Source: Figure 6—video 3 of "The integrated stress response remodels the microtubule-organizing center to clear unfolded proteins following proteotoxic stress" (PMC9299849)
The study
The authors use mouse skin squamous cell carcinoma stem cells in which the translation factor eIF2α is replaced by a tagged normal version (S51) or one that cannot be phosphorylated (S51A), so that S51A cells cannot mount the integrated stress response ("ISR-null"). They test what this response does when cells face, and recover from, a build-up of unfolded proteins.

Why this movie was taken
It is a scratch assay on S51A cells; a companion movie shows S51 cells. A confluent culture was treated for 6 h with vehicle or 100 nM bortezomib (a proteasome inhibitor), washed into drug-free medium, and scratched with a rubber scraper at the time of the wash. GFP (green) marks all cells. Time-lapse confocal imaging, one image every 2 min for 8 h. The file opens with a panel labelled "Condition: Vehicle" (scale bar 50 µm) and ends with one labelled "Condition: Bortezomib" (scale bar 70 µm), so the magnification differs. The clock is at lower right; it reads zero in the first vehicle frame and about 7 h 58 min in the last bortezomib frame.

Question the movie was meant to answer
How do S51A cells at the wound edge behave over 8 h, with and without prior bortezomib treatment?

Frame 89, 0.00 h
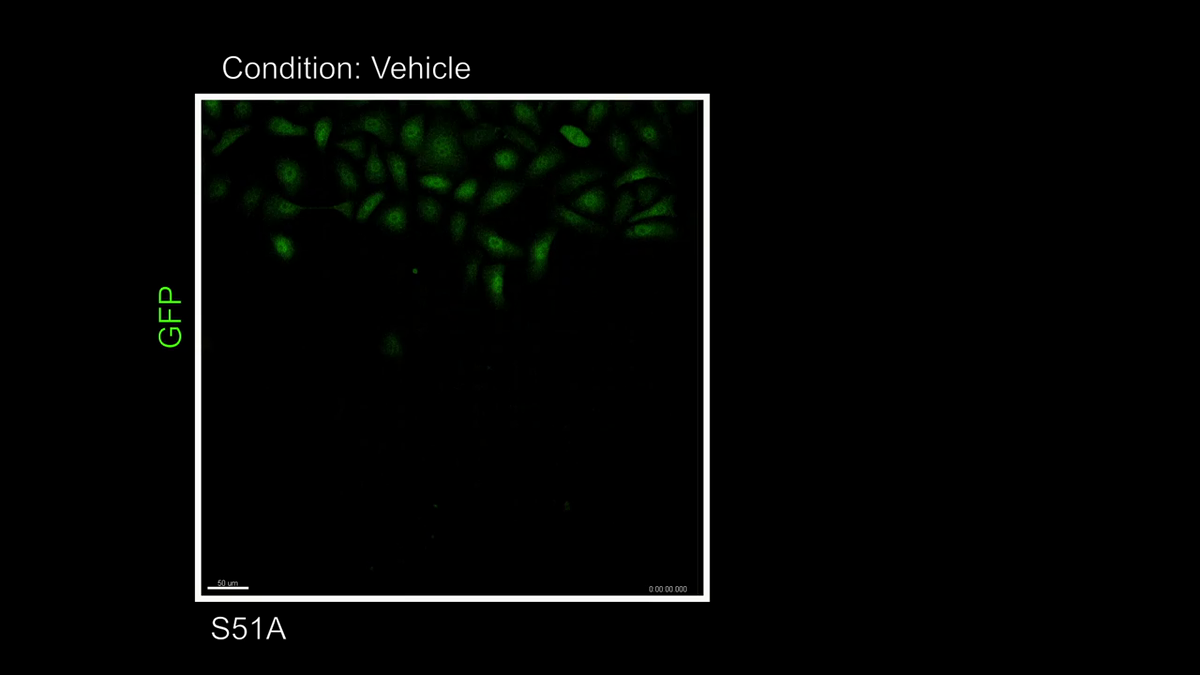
These squamous carcinoma stem cells have just lost their neighbours on one side, and the vehicle-treated S51A sheet is at the start of its wound response. In keratinocyte-derived cells generally, a free edge triggers Rac- and Arp2/3-driven actin assembly into lamellipodia. New integrin adhesions grip the substrate, myosin II pulls the cell body forward, and cell-cell junctions pass the pull to the rows behind. All of this depends on continued protein synthesis and turnover. Normally, proteotoxic stress leads kinases such as PERK or HRI to phosphorylate eIF2α, lowering general translation while favouring messages such as ATF4. S51A cells cannot apply this brake, so the experiment asks whether they can still migrate after bortezomib has made unfolded proteins pile up. This panel is the unstressed baseline.

At time zero the GFP-filled cells form an uneven margin facing an almost empty wound, with one dim cell isolated inside it, probably left by the scraper. Edge cells are spindle-shaped or compact and point in mixed directions, without obvious broad lamellipodia, so they are not yet collectively polarized, though thin lamellae could be too faint to see. One cell is drawn into a long, thin strand reaching toward a neighbour, probably a tether stretched during scraping or earlier movement.

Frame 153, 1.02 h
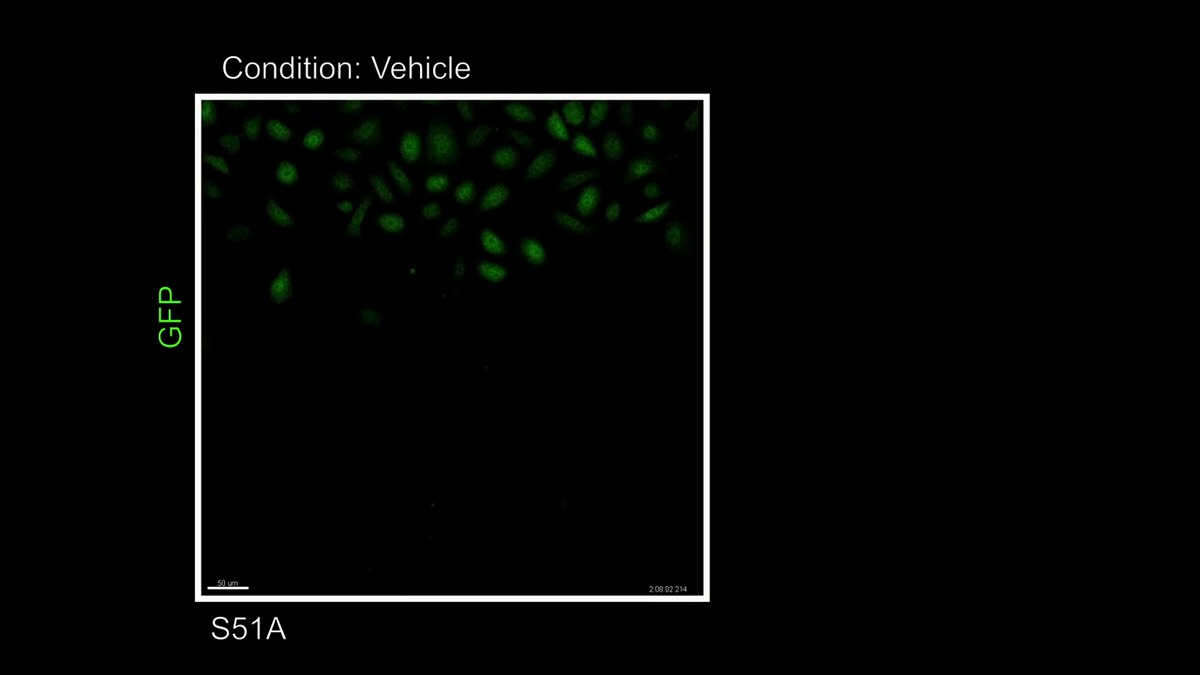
By the clock, now about 2 h 8 min, these unstressed S51A cells are motile but not yet advancing as a coordinated front. The cell below the tether has moved about 50 µm into the wound, while the isolated dim cell has drifted a similar distance back toward the sheet. A cell at the far end of the margin has slid mostly along it. The central edge cells have instead shortened from spindles into ovals, and the foremost has turned sideways and slipped back slightly. Their protrusions have probably retracted before repolarizing, though thin lamellae or a focus shift could hide spread edges.

The strand vanished between about 42 and 64 min, and its small end piece rounded up beside a neighbour, consistent with a tether failing under tension. Behind the edge, a bright compact cell rounded and became two by about 42 min, and the pair later separated: most likely a mitosis, so at least one cell without this stress brake still divides.

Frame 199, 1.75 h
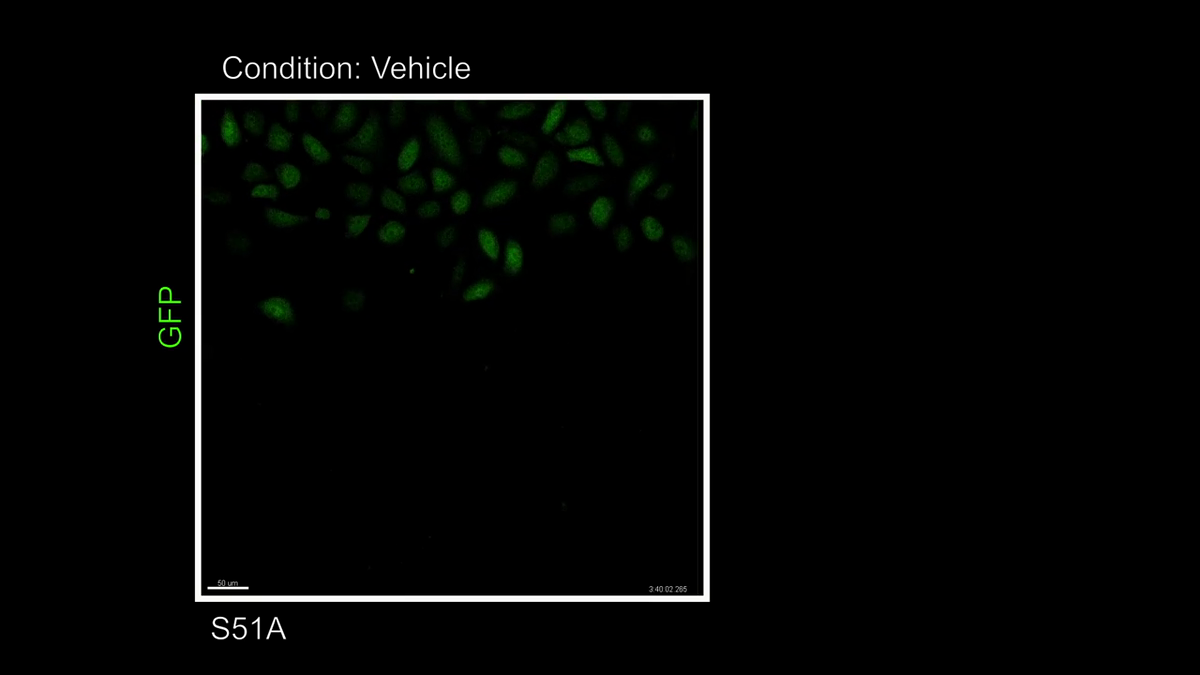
By 3 h 40 min, the unstressed S51A cells are moving into the wound along more of the margin, but each at its own pace. The foremost central cell, which had slipped back, has turned obliquely and gained about 25-30 µm, supporting the earlier idea that it was repolarizing. Its neighbour converged on it instead of advancing, while several cells farther along the margin shifted roughly 15-35 µm woundward.

The pioneer cell gained about 30 µm but swung from pointing into the wound to lying along it. Without neighbours to fix its front and rear, it has probably replaced one dominant protrusion with another. The dim cell still drifts back toward the sheet.

Cells behind the edge are also moving: one rounded up, crossed about 70 µm diagonally toward the margin, then lengthened again, outpacing the leaders. Followers are thus probably crawling with their own protrusions rather than only being towed, through a sheet with loose junctions.

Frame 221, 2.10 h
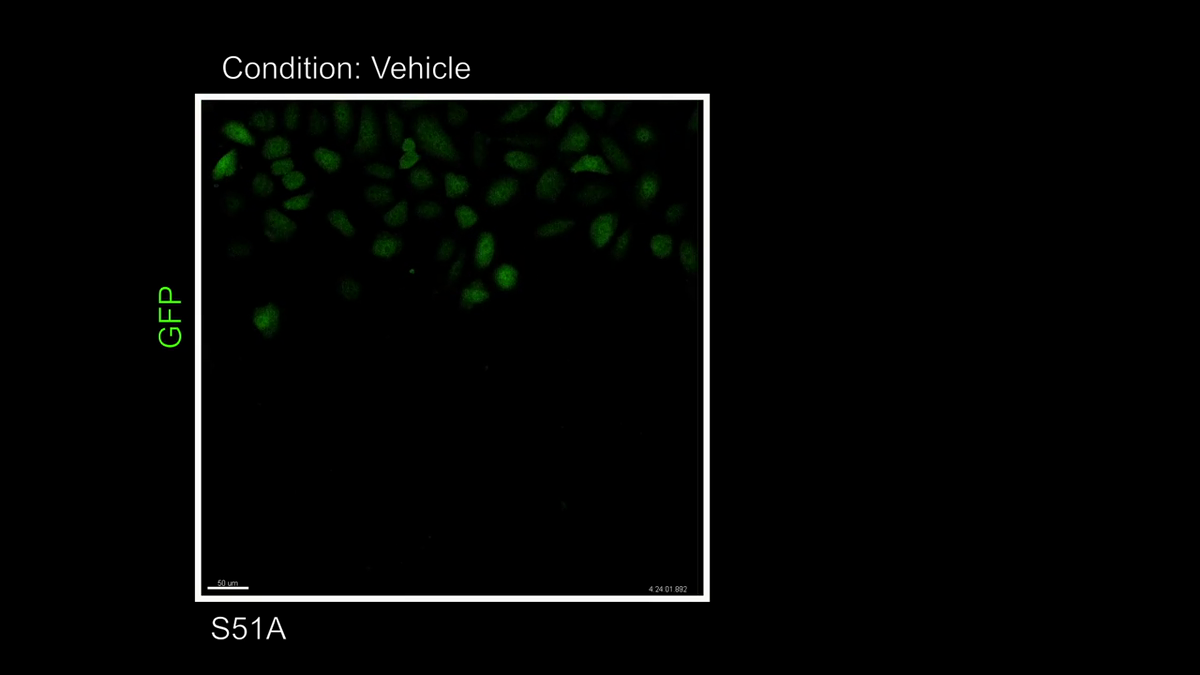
Proliferation and migration are running together in this unstressed S51A sheet. Two cells behind the edge round up and each becomes a touching pair, one by about 4 h 10 min and the other by 4 h 16 min. This is most likely mitosis: a stiffening actomyosin cortex and weakened adhesions round the cell, then a contractile ring splits it. These cells probably entered the cycle before the scratch, since wound-induced re-entry usually takes longer. The first daughters are already lengthening. Rounding alone does not mean division, because a neighbour just below the first pair also rounded, then stretched into a spindle undivided.

The advance is still uneven. The foremost central cell barely gains ground, while its companion rounds slightly and closes up by about 20-25 µm. Two cells farther along the margin move about 20 µm woundward. The pioneer turns again, gaining only about 12 µm into the wound, which fits unstable polarity. A spindle-shaped edge cell apparently draws in its long tail and broadens, as expected when rear adhesions release.

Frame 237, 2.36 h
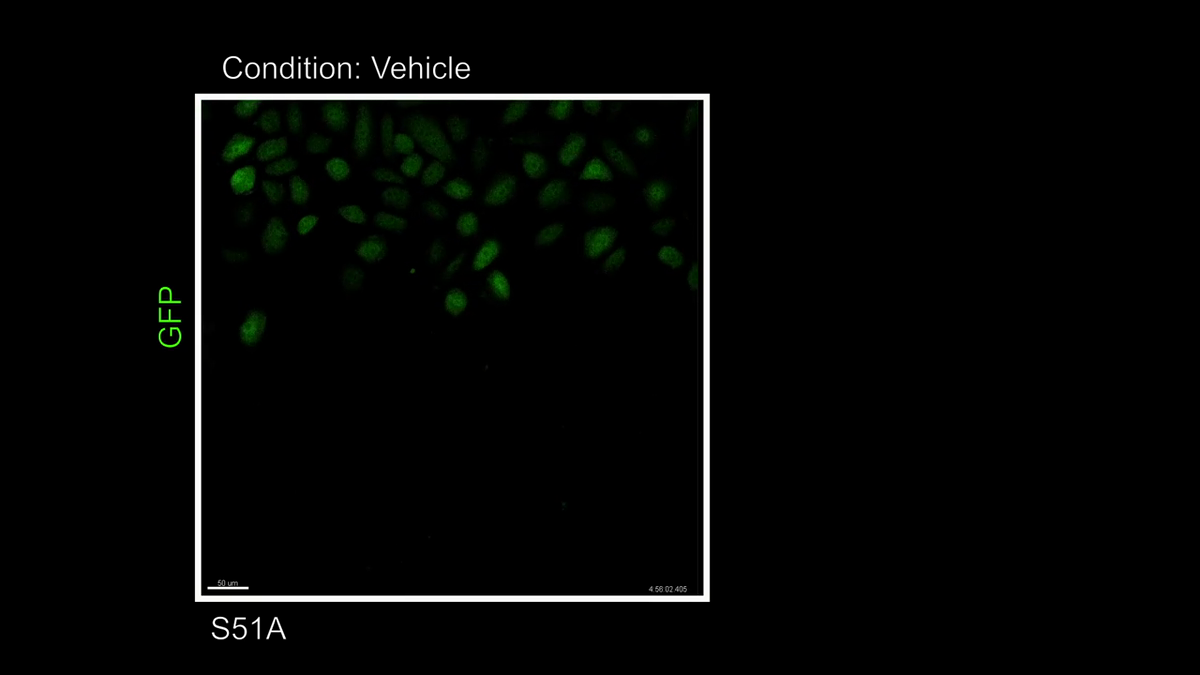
These unstressed S51A cells are completing division and going back to crawling. By 4 h 56 min, the daughters in both recent pairs have spread and drawn apart, from about 20 to about 30-35 µm between centres, and one is lengthening toward the wound. This strengthens the reading of mitosis: after the cortex relaxes, daughters probably rebuild adhesions and protrusions and crawl away from each other.

The margin still lacks a shared direction. The foremost central cell slides about 20 µm sideways and rounds up, opening a wider gap from its companion, which lengthens and gains only about 10 µm. The pioneer moves just as obliquely. Two cells near one end advance about 20 µm, while the dim cell and one just behind the margin slip back. These opposite motions fit individually steered crawling with weak coupling between neighbours.

A spindle behind the edge moved about 30 µm woundward and shortened into a compact oval, probably through rear retraction, although early mitotic rounding is possible.

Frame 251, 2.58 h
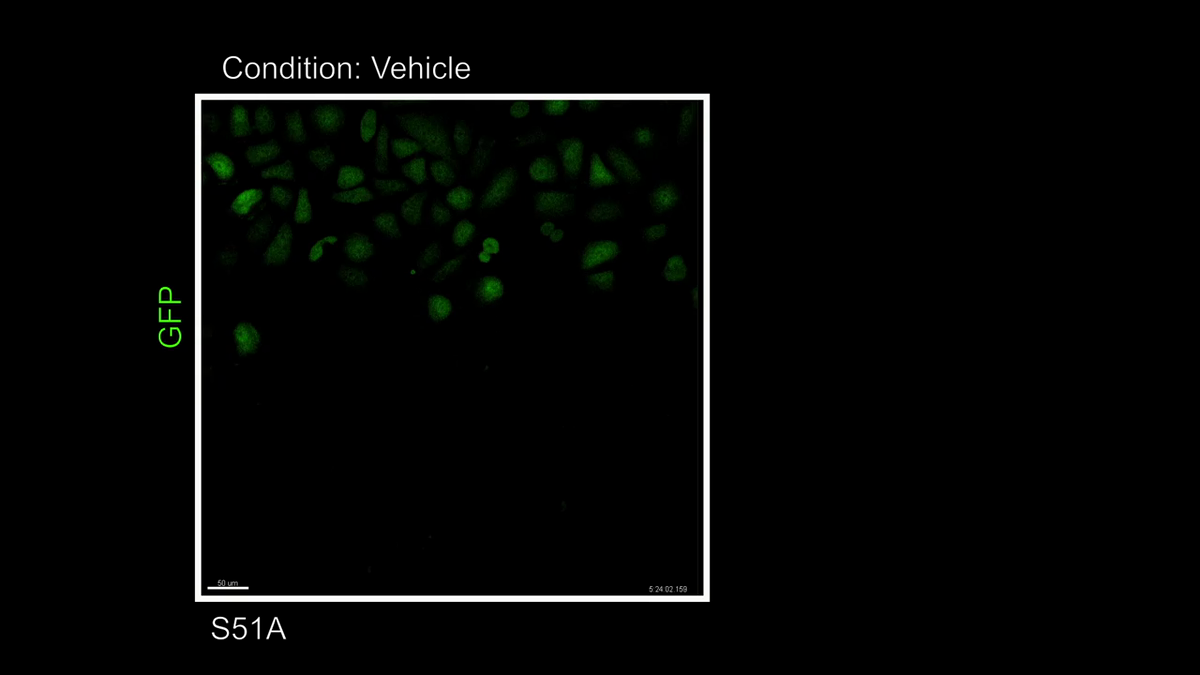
Division continues in this unstressed S51A sheet, now right behind the central edge. One bright cell there rounds up and stays single until about 5 h 20 min, then is sharply lobed by 5 h 24 min. That speed fits a contractile ring cutting a rounded mitotic cell. The lobes are unequal and one looks notched, which could be the blebbing common in cytokinesis, although abnormal division or early fragmentation remains possible. Behind the margin farther along, a spindle has been replaced by two small, matched, touching cells, probably new daughters.

Another cell follows a different path: without rounding, it stretches into a curve and then narrows to a thin neck while moving about 30 µm, mostly woundward. It is probably crawling between neighbours with a slow-releasing rear.

Advance remains individual. Several cells along the margin and behind it gain about 15-30 µm, and the pioneer about 12 µm. The foremost central cell slides mostly sideways, its companion rounds, and one follower retreats about 20 µm, again suggesting weak coupling.

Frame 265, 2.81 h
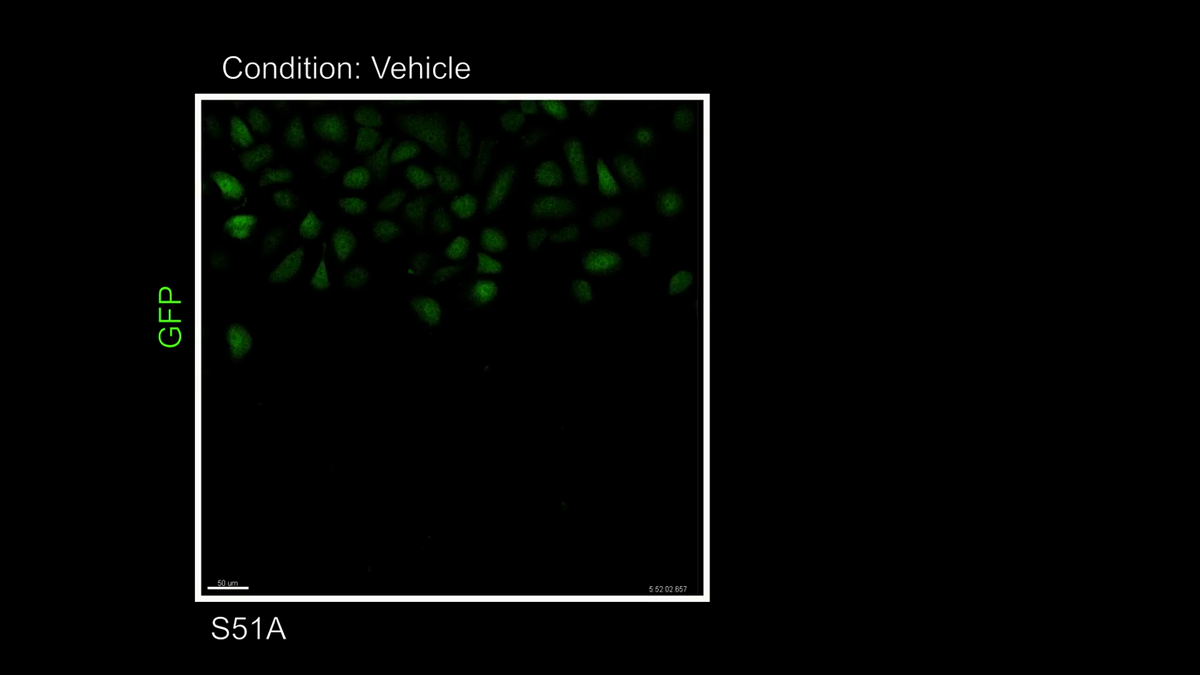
By 5 h 52 min, the unstressed S51A cells on the pioneer's side of the sheet are starting to move together. Four or five neighbouring cells each gain about 25-30 µm woundward, roughly 1 µm/min. Local alignment, by junctional pulling or simply free space, probably now adds to individual crawling. It has not spread: the foremost central cell and the pioneer still slip mostly sideways, and the central companion barely moves.

The thin-necked cell draws in its neck, compacts, then spreads into a triangle with a broad front facing the wound and a fine trailing tail, about 30 µm farther on. This supports crawling with a slow-releasing rear.

The notched central pair has become two similar, spreading cells about 28 µm apart, making ordinary cytokinesis far likelier than fragmentation. The small matched pair has also spread and separated, to about 33 µm. Deeper in the sheet, an oval cell becomes two rounded, touching cells along its long axis by 5 h 34 min, most likely another division.

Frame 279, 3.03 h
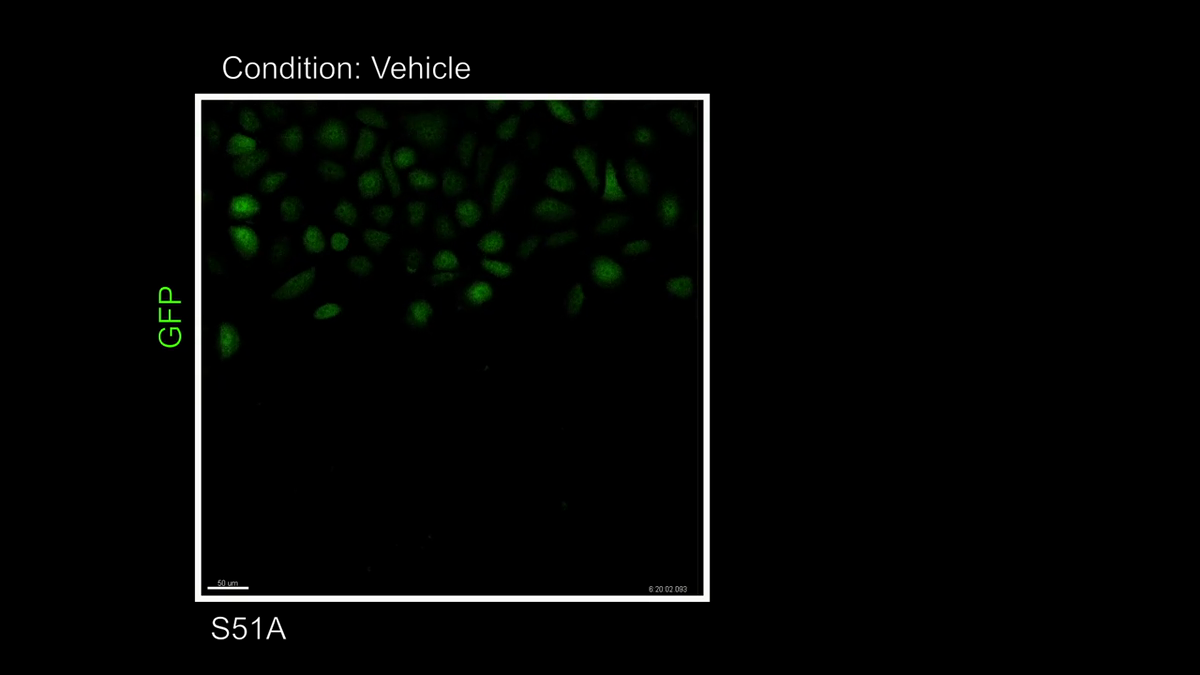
The cells on the pioneer's side are still advancing, and a former follower has now joined their leading edge. The triangular cell draws in its fine tail by about 6 h 2 min, shortens into an oval and ends roughly 40 µm farther into the wound, about 1.4 µm/min. This fits rear adhesions letting go while myosin II contracts the cell body. Its long axis now lies along the margin, yet it keeps moving outward, so it is crawling broadside, probably behind a lamella too thin for the GFP to reveal. Neighbours behind it gain about 15-30 µm woundward, so the local alignment persists.

Elsewhere, progress remains weak. The pioneer and foremost central cell slide mostly sideways, the central companion barely moves, and cells toward the far end gain only about 5-15 µm. A wider front still has not formed.

Just behind the advancing group, one large cell shrinks to a small, smooth sphere by about 6 h 16 min. Mitotic rounding is likely, but it has not divided, so temporary retraction or detachment remains possible.

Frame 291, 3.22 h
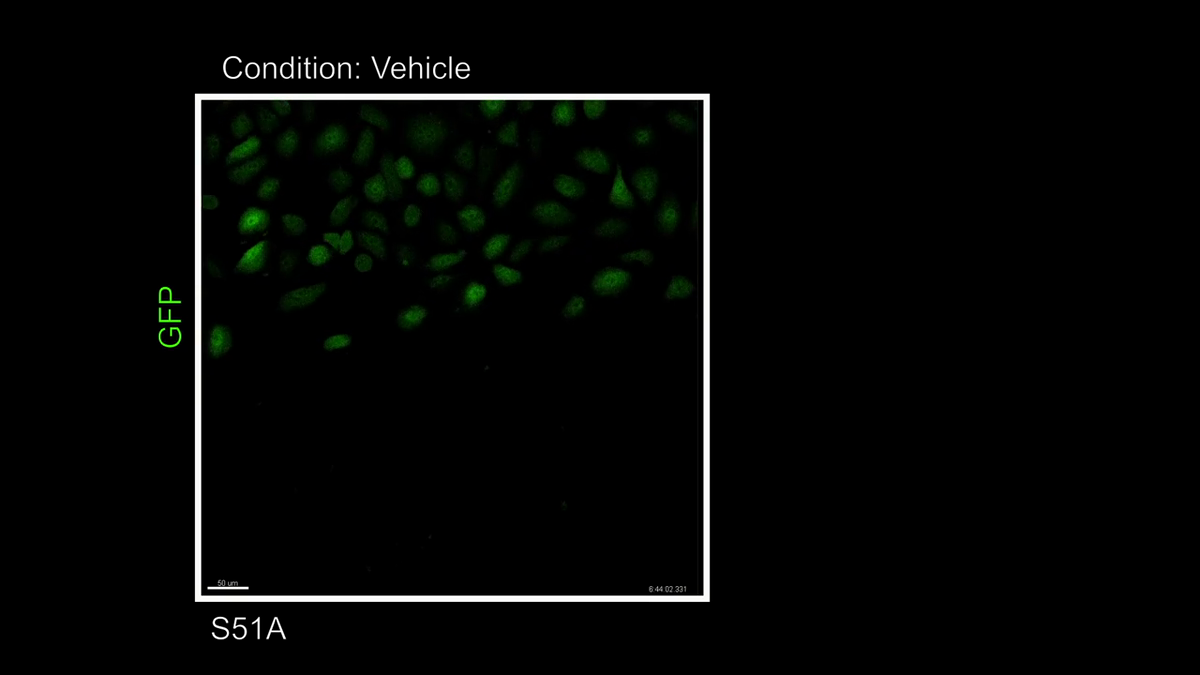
The small sphere behind the advancing group was a mitotic cell. It stays single until about 6 h 28 min, becomes two touching lobes by 6 h 32 min, and its daughters are already broadening into angular shapes by 6 h 44 min. This fits fast ring constriction followed by cortical relaxation and renewed adhesion, and makes detachment unlikely. A dim neighbour has now rounded into a smooth disc, perhaps the next mitosis, though still undivided.

The former follower advances about 37 µm more, roughly 1.5 µm/min, still broadside, so this mode of crawling is sustained and not a passing turn. Several cells behind it gain about 15-20 µm, so unstressed S51A cells sustain local alignment while dividing. The pioneer still slips sideways, and far-end cells gain only about 0-12 µm, leaving the front uneven.

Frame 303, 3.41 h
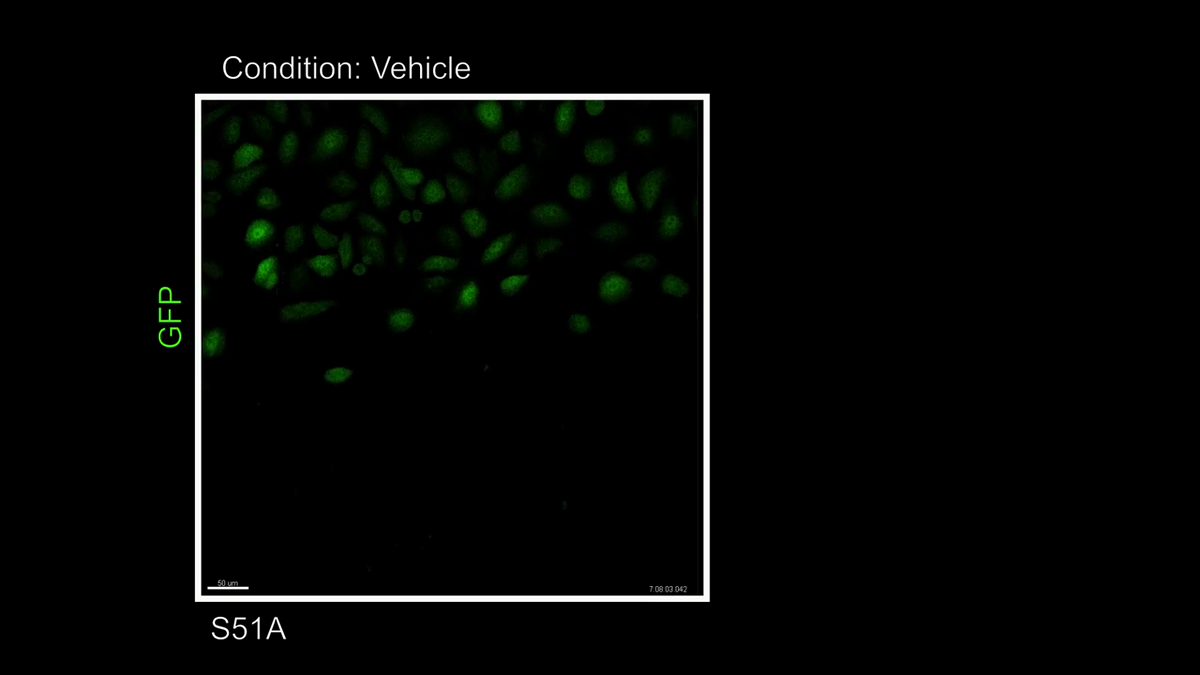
Two more unstressed S51A cells divide within minutes of each other. The dim disc behind the advancing group stays single until about 7 h, is irregular by 7 h 4 min and is two small, touching daughters by 7 h 8 min, confirming the suspected mitosis. A nearby oval cell rounds up, pinches into two lobes by 7 h 4 min and then shows two separate small bodies, most likely anaphase and cytokinesis within minutes. The earlier sphere's daughters draw apart from about 17 to 30 µm; one lengthens toward the wound, so adhesion and polarity probably return within about 40 min of cleavage.

The former follower holds its speed, gaining about 40 µm (1.7 µm/min) while still broadside. Cells behind it gain roughly 15-20 µm, so it is outrunning rather than towing them. The pioneer and foremost central cell still slip mostly sideways. At the far end, one cell compacts into an oval while gaining about 20 µm, probably by rear retraction, but its neighbours barely advance.

